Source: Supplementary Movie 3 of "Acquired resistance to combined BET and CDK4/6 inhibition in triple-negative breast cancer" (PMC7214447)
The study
The authors treat human triple-negative breast cancer cell lines with the BET inhibitor JQ1, the CDK4/6 inhibitor palbociclib, or both, and examine growth, drug resistance, DNA content and cell division.

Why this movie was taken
It belongs to a live-imaging set comparing SUM159 cells in DMSO, JQ1, palbociclib or the combination; this one is palbociclib alone (the dose for imaging is not stated separately). Green is H2B-GFP, marking chromatin; red is membrane-TdTomato, a plasma membrane label. Single panel, 400 by 400 pixels, widefield fluorescence, 20X objective. Images were taken every 10 min; four z-steps of 0.5 µm were acquired, but how they were combined is not stated. The printed clock is hours:minutes after treatment, running from 29:50 to 38:40. Successive video frames may repeat the same time point. No scale bar.

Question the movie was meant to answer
In palbociclib-treated cells, what happens to the chromatin and the cell outline over this period, and if a cell divides, how does the division proceed?

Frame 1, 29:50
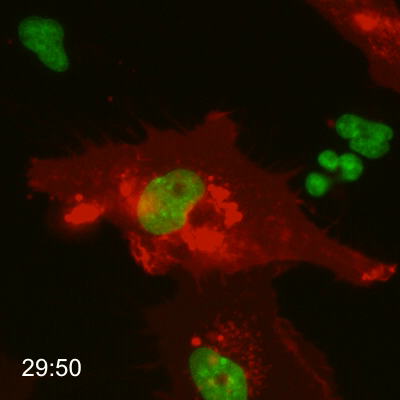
These are human triple-negative breast cancer cells (SUM159), with H2B-GFP built into nucleosomes to report chromatin packing and membrane-TdTomato marking the plasma membrane and internal membranes that carry it. To enter the cycle, cells normally use cyclin D–CDK4/6 to phosphorylate RB, which frees E2F to switch on S-phase genes. Palbociclib blocks that kinase, so RB-competent cells should stall in G1, though cells already past the restriction point, or escaping the block, can still divide. The movie tests whether a treated cell enters mitosis, and whether it then separates its chromosomes and cytoplasm cleanly.

Nearly 30 hours into treatment, every visible nucleus is in interphase. The central cell is flat and well spread, with thin processes along its edge, and its chromatin is decondensed around a dark area that is probably a nucleolus. Its nucleus is indented beside bright membrane clusters, probably endosomes or Golgi. H2B alone cannot say whether it is in G1, S or G2. To one side lie a lobed nucleus and three small round chromatin bodies. They may belong to one multinucleated cell left by an earlier faulty division, but the membrane label there is too weak to show the cell boundaries.

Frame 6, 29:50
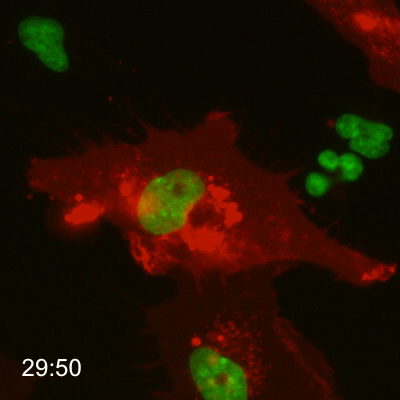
The cells are at the same moment as before: the clock still reads 29:50, so this is the same time point repeated and no biological time has passed. The central cell's unchanged interphase chromatin and spread outline therefore cannot be read as evidence that palbociclib is holding it in G1. A test of arrest needs later time points. If this cell is already past the CDK4/6-dependent step, its H2B-GFP should condense into compact chromosomes and its edges should draw in as it rounds up for mitosis; if it is arrested, its nucleus should stay decondensed and its body flat while the clock advances.

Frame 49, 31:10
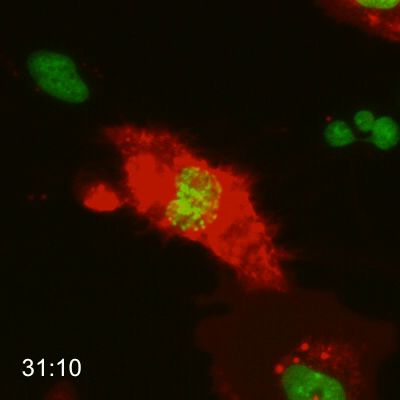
The central cell is entering mitosis despite palbociclib. Through 30:50 its H2B-GFP stayed diffuse around a dark nucleolus while its edges began to ruffle and draw in; by 31:10 the chromatin has condensed into separate clumps and threads still confined to a nucleus-sized area, which fits late prophase. Cyclin B–CDK1, which palbociclib does not target, probably drives this by activating condensin and loosening adhesions. The body shrinks to a thick spindle shape with fine spikes, probably retraction fibres, so rounding is under way but incomplete. The stronger membrane signal partly reflects this thickening. The cell must have passed the CDK4/6-dependent step, before treatment or by incomplete block; the movie cannot say which.

The neighbouring nuclei remain in interphase. A thin chromatin thread now visibly joins two of the small round bodies, which supports an earlier faulty segregation, though the lobed nucleus has left view and its link to them remains unproven.

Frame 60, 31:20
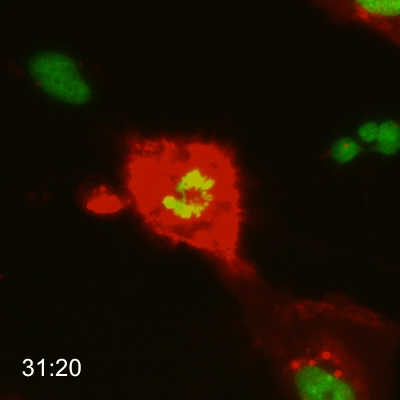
The central cell has moved from prophase into prometaphase within one ten-minute interval. Its separate H2B-GFP clumps have packed into a smaller, brighter, irregular ring with projecting chromosome arms and a chromatin-poor centre, so the nuclear envelope has probably broken down, though no envelope marker confirms it. In other human cells, chromosomes often form such a ring around the young spindle as microtubules capture kinetochores, which could explain the hollow centre here. The two heavier arcs are not separated sisters: chromatin still joins them and no metaphase plate has appeared. Whether the small knob at one end is an unaligned chromosome group cannot be judged yet.

The cell has pulled in its long ends and become more compact, probably through actomyosin cortical tension and weakening adhesions. A tapered membrane bridge still meets the neighbour, whose broad lamella has narrowed; which cell owns the bridge is unclear. The other nuclei remain in interphase.

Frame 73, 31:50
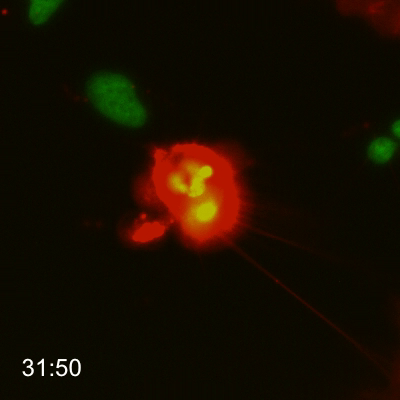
The central cell has probably left metaphase and begun separating its chromosomes, but irregularly. At 31:30 its H2B-GFP formed two heavy masses with small pieces between them. By 31:40 these had merged into one compact mass with a small gap, so the 31:30 split was still prometaphase congression; the later mass could be a metaphase plate seen nearly face-on. By 31:50 a branched chromatin mass lies apart from a compact, out-of-focus one, consistent with APC/C-driven loss of cohesin about 40 minutes after prophase. The compact mass may be seen end-on, so its share of the chromatin cannot be judged. The branching could reflect a multipolar spindle, or a bipolar anaphase with scattered or lagging chromosomes, tilted and blurred by focus. In a DMSO-treated cell of the same set, a straight plate splits into two parallel bars with a deep furrow already between them. Spindle poles are unlabelled.

The cell fully rounded by 31:40, probably through cortical tension and osmotic swelling, leaving retraction fibres. It is now elongating along the chromatin axis with an out-of-focus bulge, perhaps a bleb, but shows no definite cleavage furrow. The broad link to the neighbour has thinned to taut membrane threads, probably retraction fibres. The other visible nuclei remain in interphase.

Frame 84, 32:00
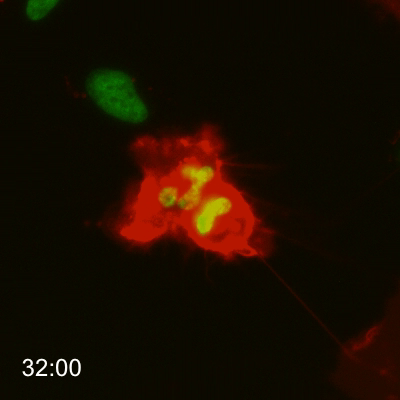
The central cell is leaving mitosis with its chromosomes scattered into several masses. Its H2B-GFP now forms a large curved bar, a branched mass thinned at its waist, and a smaller round body with a dim centre, plus a speck beside the branched mass. Three masses fit a tripolar anaphase, but also a bipolar one in which the bar faces a ragged set of chromosomes and a lagging group closes up apart as the small body. The thin waist could be lagging or tangled chromatin. The round body may be a small nucleus or micronucleus beginning to form, though no envelope marker shows this.

The cell has lost its round shape within ten minutes and pushes out lobes, one a ruffled sheet. Falling CDK1 activity probably lets Rac-driven actin and adhesions return. One apparent lobe is partly a separate object: the membrane-rich body without H2B that has lain against the cell since 29:50 now touches or is overlapped by the spreading edge. The notch beside it is therefore weak evidence for a cleavage furrow, and the cytoplasm around the chromatin remains continuous. Extra centrosomes could cause a tripolar division; one cell cannot link it to palbociclib. The neighbouring nuclei still in view stay in interphase.

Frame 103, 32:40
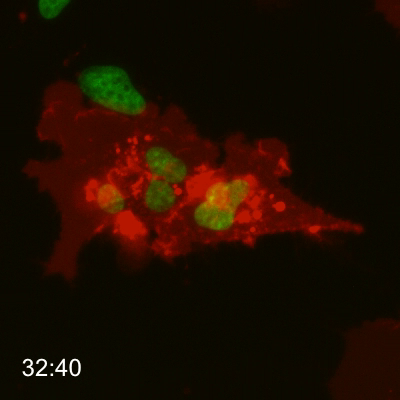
The central cell has finished mitosis and is rebuilding its chromatin as several unequal nuclei. As the H2B-GFP loosens, dims and takes on smooth outlines, the large bar swells into a multilobed nucleus. The branched mass becomes one nucleus with a narrow waist: a membrane-filled hole opens there by 32:20, but chromatin still joins its lobes at 32:40. The small round body swells by about a third, so it is a small nucleus in its own right. CDK1 substrates are probably being dephosphorylated and envelopes are sealing around each chromosome group. By summed H2B-GFP the three hold roughly 53, 39 and 8% of the chromatin. If the small one joins the waisted one, that is close to an even two-way split, so a bipolar division with a stray chromosome group fits at least as well as a tripolar one.

By 32:30 the cell has respread into flat lamellae, probably through Rac-driven actin and new adhesions; one side then narrows to a tapered process. Bright membrane bodies gather near the nuclei, perhaps endosomes or re-forming Golgi. The membrane-rich body that predates mitosis stands clear of the edge at 32:10, then is carried along the spreading margin. Dense membrane and a notch beside the multilobed nucleus might mark partial cleavage, but no clear gap yet divides the cytoplasm.

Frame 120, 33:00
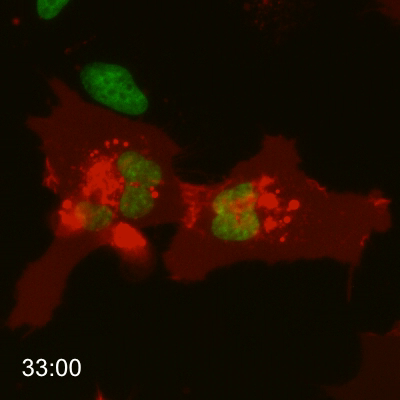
The cell is now resolving into two daughters: one carries the two-lobed nucleus and the small one, the other the multilobed nucleus. At 32:50 the dense membrane between them stretches into a band, with fine threads, probably retraction fibres, across the notch above. By 33:00 a gap has opened below, leaving a narrower, membrane-rich neck, and the main nuclei lie about 60% farther apart than at 32:40. A furrow probably formed here during respreading, hidden by overlapping cytoplasm, and traction now pulls its two sides apart. A DMSO-treated cell in the same set shows a deep furrow as soon as its chromosomes separate; here a clear gap appears only about an hour later. The neck could be an unsevered bridge or two overlapping edges.

The multilobed daughter replaces its tapered process with a broad ruffled lamella by 32:50, probably through Rac-driven actin, and pulls outward. The other daughter extends a long lobe past her small nucleus, which stretches into a bean shape by 33:00. No gap or furrow separates her nuclei, so she is multinucleate; the movie shows no attempt at a third cleavage. Membrane clusters, perhaps Golgi or endosomes, gather mostly on the sides of the main nuclei away from the neck, as expected if separate centrosomes organise them.

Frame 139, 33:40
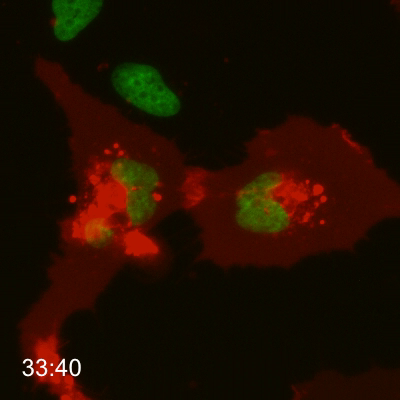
The two daughters keep pulling apart, but they have not clearly separated. Their main nuclei move about a quarter farther apart, mostly by 33:20, while the neck shortens into a narrow band with a dense membrane patch. A fine thread runs from it toward the multilobed nucleus, perhaps an intercellular bridge or a membrane fold; without a midbody marker, abscission cannot be judged. The multilobed daughter spreads into a broad lamella, probably through Rac-driven actin, and its membrane clusters gather in the nuclear cleft facing away from the neck, as Golgi or recycling endosomes would around a centrosome.

The other daughter stays binucleate, with no furrow isolating the small nucleus. The waist of her two-lobed nucleus broadens as the hole in it closes down, and the small nucleus rounds up from its stretched shape by 33:40. Her membrane clusters disperse, then mass between the nuclei by 33:40, around a dark space that may be a vacuole; focus could exaggerate this change. Her upper end narrows to a tapered process. A spiky, membrane-rich cell enters from outside the field below her from 33:10 and meets the end of her long tail by 33:30, so the bright tip there at 33:40 is a neighbour touching or overlapping her.

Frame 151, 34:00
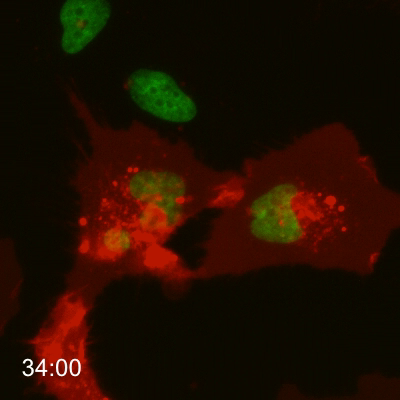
The two daughters stop separating and make contact again, so division remains unresolved. Their main nuclei hold their spacing to 33:50, then sit slightly closer by 34:00; the shared drift of the neighbouring nuclei is stage movement. The multilobed daughter spreads back toward its sister, and by 34:00 her lower edge reaches the old membrane-rich body that rides on her sister's margin, enclosing a gap. This is edge contact rather than refusion, and the neck persists without visible abscission.

The other daughter throws out a ruffled lobe at 33:50, probably by Rac-driven actin, but withdraws it within ten minutes, leaving fine spikes that are probably retraction fibres. Her upper process also thins. Her lower tail narrows as the neighbouring cell advances along it, probably using it as a track or overlapping it. Her membrane clusters scatter into puncta by 33:50, so the massing at 33:40 was transient or exaggerated by focus. By 34:00 a membrane body lies over the lower lobe of her main nucleus and the H2B-GFP there thins to a ring, so it is probably pressing into the nucleus. The small nucleus shares her cytoplasm, with no boundary around it.

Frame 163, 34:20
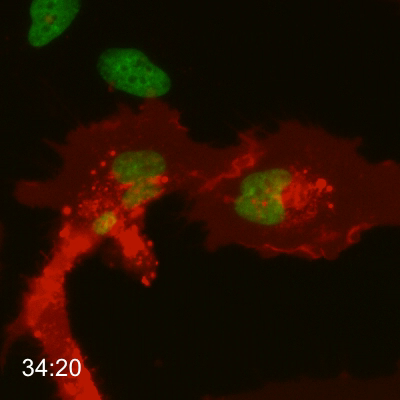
The second contact between the daughters proves temporary: by 34:10 the multilobed daughter has lost her lower strand. The old membrane-rich body on her sister's margin, which she had touched, is left drawn out and is beaded with puncta by 34:20. This favours edge adhesion over refusion. At the original neck the daughters now meet along a broader front, crossed by a folded membrane line. That line could be two apposed or overlapping edges, which would suggest separate cells, but a surface ruffle would look similar and abscission remains unproven.

Both daughters remodel their edges, probably through Rac-driven actin: the multilobed daughter ruffles her lower margin, while her sister withdraws her upper process and extends a broad side lobe by 34:20. The neighbouring cell climbs along the tail until its tip reaches the small nucleus, which becomes narrower, perhaps by compression or tilt. Having entered from outside the field, this cell is not cytoplasm from the division, and it carries no visible chromatin into the contact. The membrane body over the two-lobed daughter's lower lobe shrinks, and chromatin fills back in. Chromatin stays decondensed, consistent with interphase.

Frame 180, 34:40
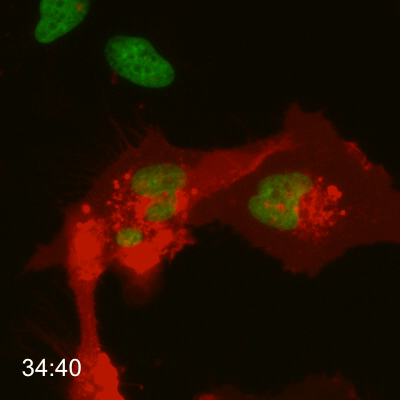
The two daughters now look more like separate cells whose edges overlap, because the folded membrane at their junction opens into a tapered sheet that reaches from the two-lobed daughter across her sister. The sheet is brighter than either lamella, as expected where two cells' membranes stack, though a hidden bridge could persist and abscission is unproven. Their main nuclei keep about the same spacing.

The neighbour beside the small nucleus is being stretched: its body thins by 34:30 to a stalk joining two thicker masses, leaving fine retraction fibres where its edge withdrew. Its own contractility and continued hold on the two-lobed daughter probably pull against each other. The small nucleus travels with the two-lobed nucleus, not with the neighbour, which favours shared cytoplasm.

The membrane-rich body on this daughter's margin draws back by 34:40 from a beaded lobe into a dense mass with an out-of-focus dome, the form it had before and just after mitosis. It contains no detectable H2B, so it may be a cell remnant or fragment stuck to her, now deformed by contact. The two-lobed daughter also withdraws her upper lamella, while her sister extends an upper corner. Chromatin remains interphase-like.

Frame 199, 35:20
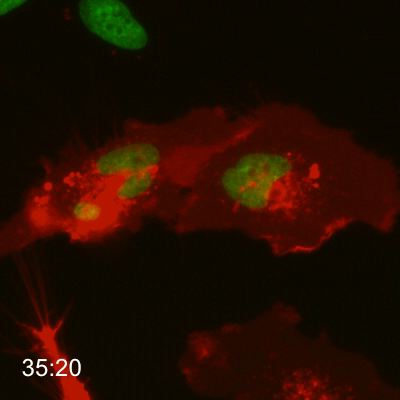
The neighbouring cell lets go of the two-lobed daughter, leaving the small nucleus on her side. Its stalk narrows at 35:00, becomes a taut strand by 35:10, and by 35:20 the cell has recoiled to a spiked tip trailing fine threads. Actomyosin contraction and opposing traction probably thinned it, and the threads are probably retraction fibres. This looks like a migrating cell detaching after contact rather than a late cleavage, because it came in from outside the field before touching her; whether any of its membrane stays behind cannot be judged.

The membrane-rich body on her margin unfolds into a lobe full of puncta at 34:50, contracts to a dome at 35:00, then merges in view with the dense cytoplasm around the small nucleus. She keeps both her nuclei in one cell with no furrow between them. She also spreads an upper lamella by 35:10 and partly withdraws it.

Her sister ruffles her lower margin, and the two sisters' edges meet more broadly around a small gap by 35:20. The overlapping sheet persists, so abscission remains unproven.

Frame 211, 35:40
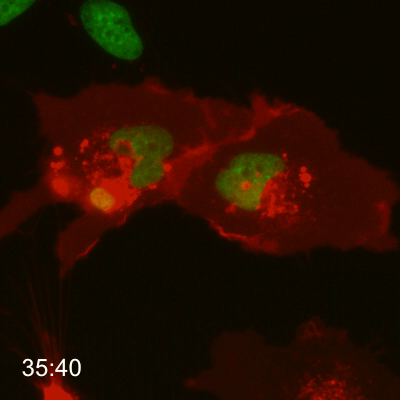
The two-lobed daughter respreads once the neighbour has let go, probably because lost tension and renewed Rac-driven actin let her protrude. Her dense cytoplasm loosens into separate membrane puncta by 35:30, and by 35:40 she has a broad upper lamella and a new lower lobe reaching toward the fine threads. The neighbour loses its spikes and retracts farther, supporting retraction fibres.

Her two main chromatin lobes form one continuous, indented outline, a single nucleus. A rounded membrane-rich body lies over one end of it at 35:30, where the H2B-GFP dims, and by 35:40 a membrane-lined pocket notches the chromatin there. A vesicle or vacuole pressing into the nucleus fits this better than thick cytoplasm merely passing above. The small nucleus lies in the same spread cytoplasm, so she remains binucleate.

The sisters draw together: their main nuclei come about 15% closer by 35:40, the small gap between their edges closes, and ruffled membrane marks most of their boundary. This favours two apposed cells, though a hidden bridge remains possible. The multilobed sister moves her ruffling along her lower margin toward the contact.

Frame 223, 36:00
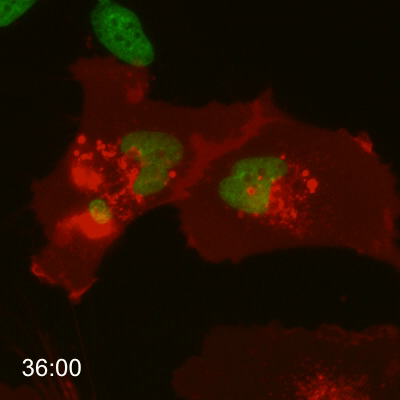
The two-lobed daughter is redirecting her protrusions, probably as Rac-driven actin shifts from one edge to others. Her long side process thins to a taper at 35:50 and is gone by 36:00, while an upper corner grows into a broad lobe that reaches the neighbouring nucleus and her lower lobe widens with ruffled tips. Her dense membrane first masses between the nuclei, then resolves into two bodies, one beside the puncta and one just beyond the small nucleus. The membrane-lined pocket in her main nucleus persists to 36:00, so it is more than a passing overlap.

The small nucleus moves somewhat farther from the main one, with the dense body beside it. No furrow cuts it off, so it probably still shares her cytoplasm, though a hidden boundary is possible.

The sisters' ruffled boundary broadens into a smooth band at 35:50 and then narrows again, as shifting overlap would. The multilobed sister loses her lower ruffle and lowers a lobe, deepening the notch beneath the contact. Abscission remains unproven, and all visible chromatin stays interphase-like.

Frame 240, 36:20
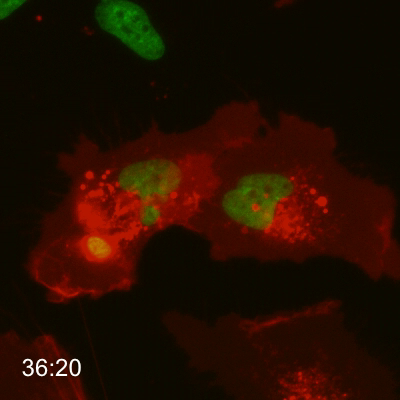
The two-lobed daughter's main nucleus is being squeezed at its waist without re-entering mitosis. At 36:10 a dense membrane body fills the nuclear cleft, and by 36:20 the lower lobe has shrunk to a small knob joined to the upper lobe by dim chromatin. Cytoskeletal forces or the body itself probably deform a weakly connected nucleus, though tilt or focus could exaggerate the shrinkage. My reading of one simple indented nucleus now looks less secure; a thin chromatin link between two lobes fits better.

She withdraws her upper lobe from the neighbouring nucleus by 36:10, then spreads a broad, ruffled lower lamella around the small nucleus by 36:20, probably through Rac-driven actin. That nucleus moves farther away as dense membrane surrounds it. It could be acquiring its own cell territory, but membrane-rich cytoplasm still connects it to the rest.

The sisters' overlap band widens and then retreats toward her nucleus. A small gap and notch opening between their upper edges favour apposed cells, without proving abscission.

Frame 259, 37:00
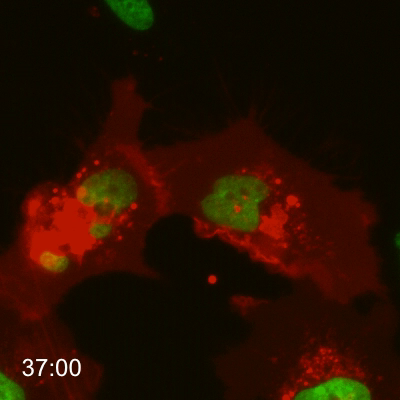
The two-lobed daughter gathers membrane among her chromatin bodies, as expected if they share one cytoplasm. Her cluster is loose at 36:30, forms a band by 36:40, masses beside the small nucleus by 36:50, and by 37:00 fills the space between it and the knob. Dynein could pull Golgi or endosomes toward centrosomes, but contraction that thickens the cell body, or focus, could also brighten this region. The small nucleus keeps roughly its spacing from the knob, so its earlier drift toward a separate territory has not continued. The knob persists, flattened, with dim chromatin above it, supporting a weakly connected lobe.

She withdraws her upper lobe by 36:40, regrows it broadly, then narrows it to a tall process, while her lower edge reaches a spreading neighbour whose nucleus comes into view at 37:00. The sisters' main nuclei move about a fifth farther apart from 36:30 to 37:00 and their overlap band shrinks to a ruffled line, favouring sliding, apposed cells; abscission remains unproven. The multilobed sister ruffles her lower margin by 37:00, probably through Rac-driven actin.

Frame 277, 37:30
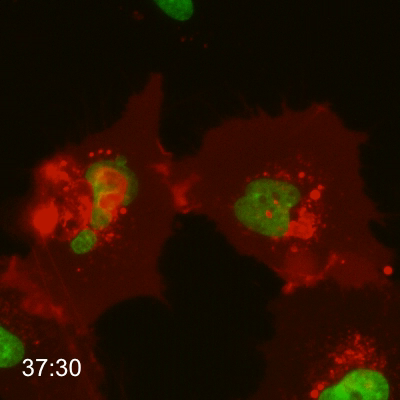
The two-lobed daughter is drawing her chromatin bodies together inside one spreading cytoplasm, which fits a binucleate cell with no boundary between her nuclei. Her dense membrane loosens by 37:10, leaving a compact body at the outer edge, and the space it filled between knob and small nucleus roughly halves by 37:30. The knob regains broad chromatin continuity with the main lobe, so its isolation was partly deformation or focus, not loss of chromatin.

By 37:30 a folded membrane body overlies her main nucleus, leaving chromatin clearest at the rim, and a tiny chromatin bud appears at the top. It could be a dorsal ruffle, a vesicle or a membrane-filled nuclear indentation; smaller bodies dented this nucleus at 34:00 and 35:30, which favours an indentation. The bud may be a nuclear bleb.

She fans out a broad lower lamella by 37:20, probably through Rac-driven actin, then partly withdraws it. The sisters' main nuclei separate by about a quarter, mostly before 37:20, while their contact narrows to a ruffled neck. This fits traction peeling apart overlapping edges, but abscission remains unproven.

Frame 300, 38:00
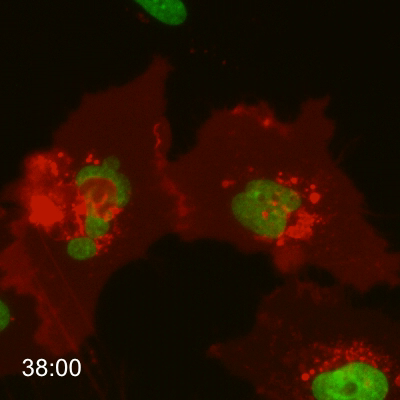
The two-lobed daughter's main nucleus is being moulded around a membrane-lined compartment. The folded body over it at 37:30 dims and rounds into a dome with an internal fold by 37:50, while H2B-GFP is left as a crescent arching over it. This persists at 38:00, favouring a large vacuole or membrane-filled indentation pressing into the nucleus over my dorsal ruffle idea. The bud at the top enlarges by 37:40 and stays, with dimmer chromatin; it is probably a nuclear bleb, perhaps from a weak lamina or squeezing. The knob again stands out, linked by faint chromatin, and the small nucleus now almost touches it, consistent with one shared cytoplasm.

The sisters' narrow neck widens into a long ruffled boundary by 38:00, with little change in nuclear spacing, so peeling apart has reversed. Both edges protrude and retract, probably through Rac-driven actin, and her upper process broadens into a lamella. This fits overlapping cells, but abscission remains unproven.

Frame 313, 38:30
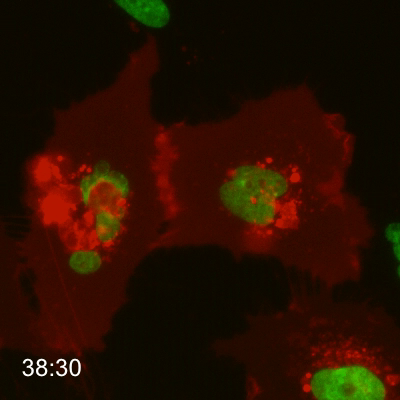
The two daughters almost part, then re-engage, which is the best evidence so far that they are two cells. Their ruffled boundary shortens at 38:10, and by 38:20 a clear gap runs between their edges, crossed only by short, thin strands near its lower end. Broad shared cytoplasm is therefore ruled out, though one strand could still be an unsevered bridge rather than a retraction fibre. By 38:30 both lamellae have spread back, probably through Rac-driven actin, into a broad, membrane-rich overlap, and the main nuclei sit slightly closer. The multilobed sister also pulls off the cell below, leaving fine retraction fibres, and ruffles her outer margin.

The two-lobed daughter's small nucleus moves away from the knob by 38:10, and membrane bodies then fill the space, so their near contact was transient. No furrow separates them, so she remains binucleate. The compartment persists as a smoother dome while the chromatin arching over it thins, supporting a vacuole or indentation pressing on the nucleus. Chromatin stays interphase-like.

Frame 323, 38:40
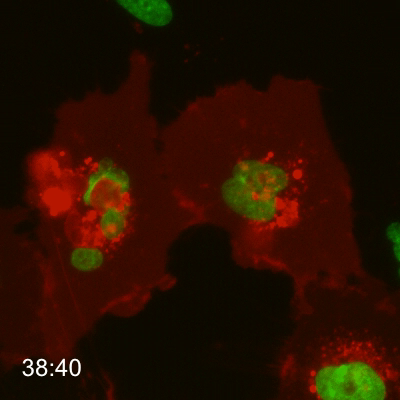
The sisters reduce their overlap but stay in contact. The thick membrane band between them is gone within ten minutes, leaving a faint seam with two small gaps and a short ruffled patch low down. This fits edges that now abut rather than stack, further supporting two cells, though a fine bridge could remain. The multilobed sister redirects her protrusion, probably through Rac-driven actin: her ruffled outer margin pulls in to a smooth edge as her upper lamella expands, and she touches the cell below again. The two-lobed daughter spreads a ruffled lower edge, deepening the notch.

Her chromatin still arches over the membrane-lined compartment, the knob is a clearer oval, and the small nucleus keeps its place with no furrow around it. Nearly seven hours after chromosome separation, all visible chromatin is interphase-like, and the multilobed nucleus covers about 1.6 times the area it did at 32:40, as a nucleus importing protein after mitosis would. Palbociclib did not stop this cell dividing, but the division left misshapen nuclei and one binucleate daughter. A tripolar anaphase or a stray chromosome group in a bipolar one could each explain that; drug causation cannot be judged from one cell.

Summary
SUM159 cells normally need CDK4/6 to inactivate RB and pass from G1 into S phase. Palbociclib blocks that step but not the later CDK1-driven entry into mitosis. The one cell followed throughout was flat and in interphase at 29:50, condensed its chromatin by 31:10, and formed an irregular prometaphase ring by 31:20. It rounded fully by 31:40 and began separating chromosomes by 31:50. By 32:00 the chromatin lay in a bar, a branched mass and a small round body. The cell respread as nuclei re-formed by 32:40, and a clear gap opened on one side by 33:00. Two daughters then pulled apart, overlapped and re-engaged, probably through actin-driven protrusion and traction, and at 38:20 only thin strands joined them. One carried a multilobed nucleus with about 53% of the H2B-GFP. The other kept a two-lobed nucleus (about 39%) and a small one (about 8%), with no furrow between them. Both remained in interphase to 38:40.

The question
The movie answers partly. It shows clearly that a palbociclib-treated cell can enter and leave mitosis about 31 hours into treatment, with chromatin condensing (31:10), scattering as it separates (31:50–32:00) and re-forming misshapen nuclei (32:40–38:40), one daughter being binucleate. The outline rounds, respreads and splits into two lobes that almost part at 38:20. A DMSO-treated cell in the same set instead splits a straight plate into two even bars with a deep furrow, although its daughters also stay in contact for hours, so lingering contact alone is not a cytokinesis defect. The error could be a tripolar anaphase, or a bipolar one leaving a chromosome group behind. The near-even share between daughters and the lack of any third furrow fit the second well; spindle poles are unlabelled. In other cancer cells, spindles that start multipolar often resolve to two poles and then mis-segregate chromosomes (PMC2719800). A fine bridge could persist, so abscission is unproven. The movie cannot say whether the cell escaped the block or had already passed it, or whether palbociclib caused the errors. Cancer lines only partly arrested by continuous palbociclib do accumulate micronuclei over time (PMC8922273), so a drug effect is plausible, but it needs many cells compared with DMSO.

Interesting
First, a membrane-lined compartment moulds the two-lobed daughter's nucleus into a crescent (37:30–38:40), with a probable nuclear bleb. Smaller membrane bodies dented the same nucleus at 34:00 and 35:30. It could be a large vacuole, a nuclear invagination or an engulfed body. I am confident of the deformation, but not of its cause. Lamin, LAMP1 and dextran labelling with confocal stacks would test it.

Second, two objects could be mistaken for parts of the dividing cell. A membrane-rich body without H2B lay against it from 29:50 and later rode on one daughter's margin, perhaps a cell remnant. A neighbour entered the field at about 33:10, met this daughter's tail, stretched and recoiled by 35:20. I am fairly sure of both origins, because each was visible before it touched her daughter cytoplasm; what the body is remains open. A viability dye and a wider field would decide.

Third, a nearby group of small round chromatin bodies and a lobed nucleus existed at 29:50, before this division, and a chromatin thread joined two bodies from about 30:10. Faulty segregation may therefore recur in this population, perhaps through extra centrosomes. I am moderately sure of the earlier error, but not of its cause or timing. Centrin and tubulin imaging from before treatment, with and without palbociclib, would test this.

